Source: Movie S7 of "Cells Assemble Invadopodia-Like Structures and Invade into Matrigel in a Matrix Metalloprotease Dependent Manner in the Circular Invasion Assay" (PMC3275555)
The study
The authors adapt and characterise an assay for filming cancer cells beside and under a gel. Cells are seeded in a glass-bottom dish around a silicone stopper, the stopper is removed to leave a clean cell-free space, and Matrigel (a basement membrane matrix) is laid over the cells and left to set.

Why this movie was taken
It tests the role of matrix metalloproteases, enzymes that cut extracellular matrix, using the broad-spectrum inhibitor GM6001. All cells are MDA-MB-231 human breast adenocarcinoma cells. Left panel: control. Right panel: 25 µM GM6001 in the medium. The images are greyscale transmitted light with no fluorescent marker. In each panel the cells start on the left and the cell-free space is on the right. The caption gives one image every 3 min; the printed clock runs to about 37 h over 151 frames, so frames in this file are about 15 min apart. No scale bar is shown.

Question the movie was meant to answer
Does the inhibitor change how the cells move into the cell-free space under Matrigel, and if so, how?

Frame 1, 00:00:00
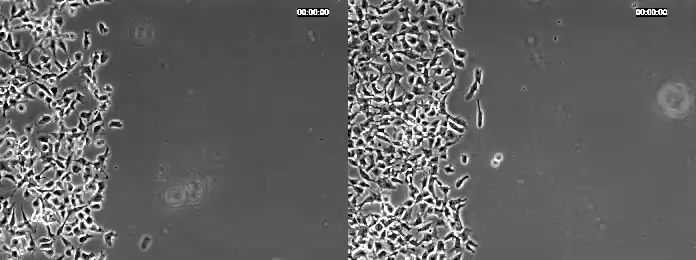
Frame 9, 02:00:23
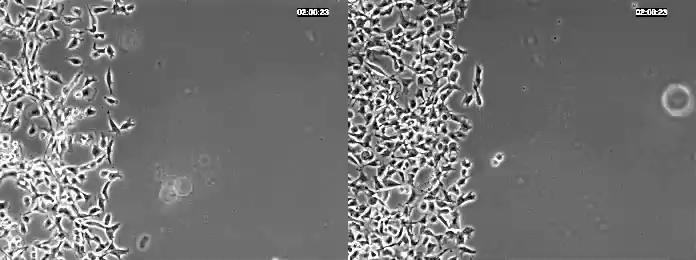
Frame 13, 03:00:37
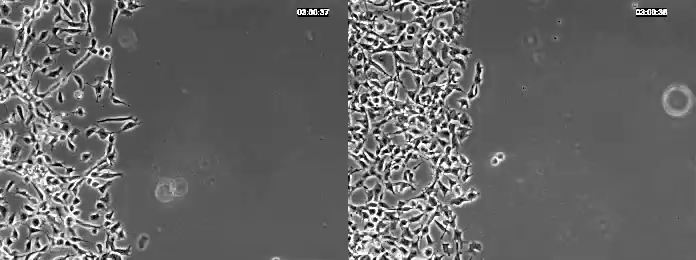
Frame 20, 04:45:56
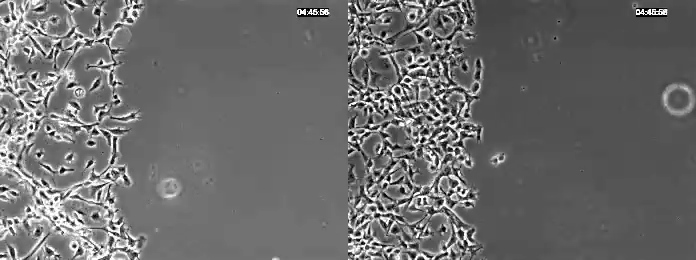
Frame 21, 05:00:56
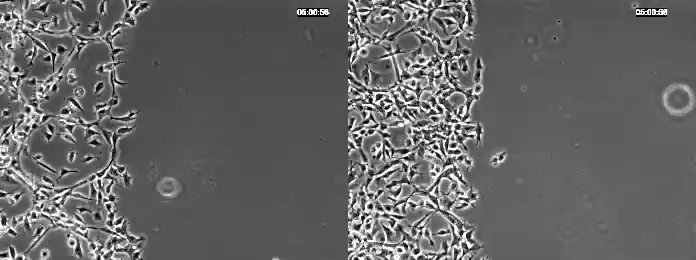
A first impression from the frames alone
Two cells that started ahead of the margin mark the site of the later treated wedge. Frames: a rounded pair stays nearly fixed, flattens and elongates over about 13 h, is reached by the population, and that place becomes a bulge and later a pointed wedge. Inference: these cells may have pre-loosened or detached the gel, or deposited cues, so inhibited cells advance best where the matrix is already breached. Chance or a head start are alternatives.

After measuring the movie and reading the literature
Two stray cells sit where a bulge grows
In one drug-treated field, one pair of stranded cells ahead of the crowd sat almost still for about 12 hours, was absorbed, and the spot stayed ahead and became a wedge; other strays left no wedge and another bulge had none in view, so nothing shows that the pair opened the gel.

The cause of the wedge cannot be tested on this film: the gel is invisible, the pair's lineage is lost at contact, and there is one pair in one treated field. What follows is what the pixels allow.

The observation is real. A rounded pair begins about 36 px ahead of the GM6001 margin. It stays nearly still while it darkens and spreads, and joins the margin at frames 46-50, about 12 h. Those rows then stay ahead and end as a wedge 26.5 px beyond the median and 35 px beyond adjacent rows. Drift, repeated frames and segmentation settings do not explain it.

The inference that the pair pre-loosened the gel is not supported. An opened gel should help once the population arrives. From frame 61 to 101 the site advanced 24.2 px against 23.5 px for the whole margin; extra gain came only in frames 101-151 (38.4 against 30.2 px). About half of the final mean lead (11.0 of 20.6 px) was present at frame 61. Its total advance by band is equalled at the top and bottom of the field, and slow rows just above exaggerate it. An arm from the neighbouring margin also fused into the bulge.

Counts are mixed. Of two treated stray sites, one became a wedge; the other ended 8.5 px behind the median. Neither of two control stray sites kept its lead. A bottom-edge protrusion grew with no stray in view until about frame 120, although cells outside the frame are possible. In uninhibited Movie S1, one of one absorbed pair became part of a finger, while the farthest finger arose elsewhere. So the association is not special to the inhibitor.

My preferred account is that this pair's head start was absorbed and later sharpened by uneven advance (about 55%). Evidence against it must be stated: other head starts were lost, the rest of the treated margin keeps no memory of its shape, and this site ranks in the top tenth for advance, higher late on. Leader or follower mechanics (20%), chance (15%) and gel breach (10%) remain.

The source paper prints this field in Fig. 3A, pair and wedge included, but reports only speed and area. It describes followers filling tunnels in untreated cells, and PMC4735823 proposes isolated cells opening tracks for groups. What is left as new is one coincidence under GM6001, of low interest until stray sites are counted over many treated margins.

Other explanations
1. The pair or its progeny became leaders, or followers behind the site pushed: about 20%. For: protrusive pointed cells hold the tip from about frame 81; a cell cable runs into the wedge; in 1 of 1 uninhibited case the pair linked to the margin as a finger. Against: lineage unresolved; a second arm fed the bulge.
2. The pair breached, lifted or conditioned the gel (first reader): about 10%. For: top-tenth advance; tunnels filled by followers are described in untreated cells. Against: pair immobile for about 12 h, no visible track, no gain in the first 10 h or so after contact, 1 of 2 treated stray sites without a wedge, one protrusion with no stray in view. The gel is not visible, so not excluded.
3. Chance coincidence: about 15%. 17% of treated rows lead by over 15 px at the end, and the site was picked after the fact. Against: the site is ahead continuously from contact.
4. Drift or imaging artefact: below 1%.

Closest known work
PMC3275555 (passages read): nearest. Same cells, assay and field; says followers fill tunnels left by leading cells. Differs: untreated cells, and no link between strays and wedges.
PMC4735823 (passages read): model plus MCF-7 sandwich gels with GM6001; proposes that isolated cells ahead may open tracks widened by the group, and that groups may invade without leaders. Same idea as a proposal; different cells and gel.
PMC6110746 (passages read): in epithelial margins, leaders are chosen by followers behind. Supports a rival; no gel.
PMC2519089 (abstract in search only): Matrigel, unlike collagen I, was not an MMP-dependent barrier to ovarian cancer cells.
Left as new: only the anecdote that one stray pair coincides with one wedge under GM6001.

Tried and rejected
First margin segmentation failed (all zeros); replaced and checked by overlay and over five settings. A broader idea, that inhibited margins keep their shape while control margins reshuffle, looked good at first (r = 0.57 for treated frames 61-151; control -0.50 for 61-121) but without the pair and bottom regions treated falls to -0.15, so it is dropped. This also weakens my own head-start account, which was lowered from 70% to 55%. Contact time was corrected from frames 50-54 to 46-50.

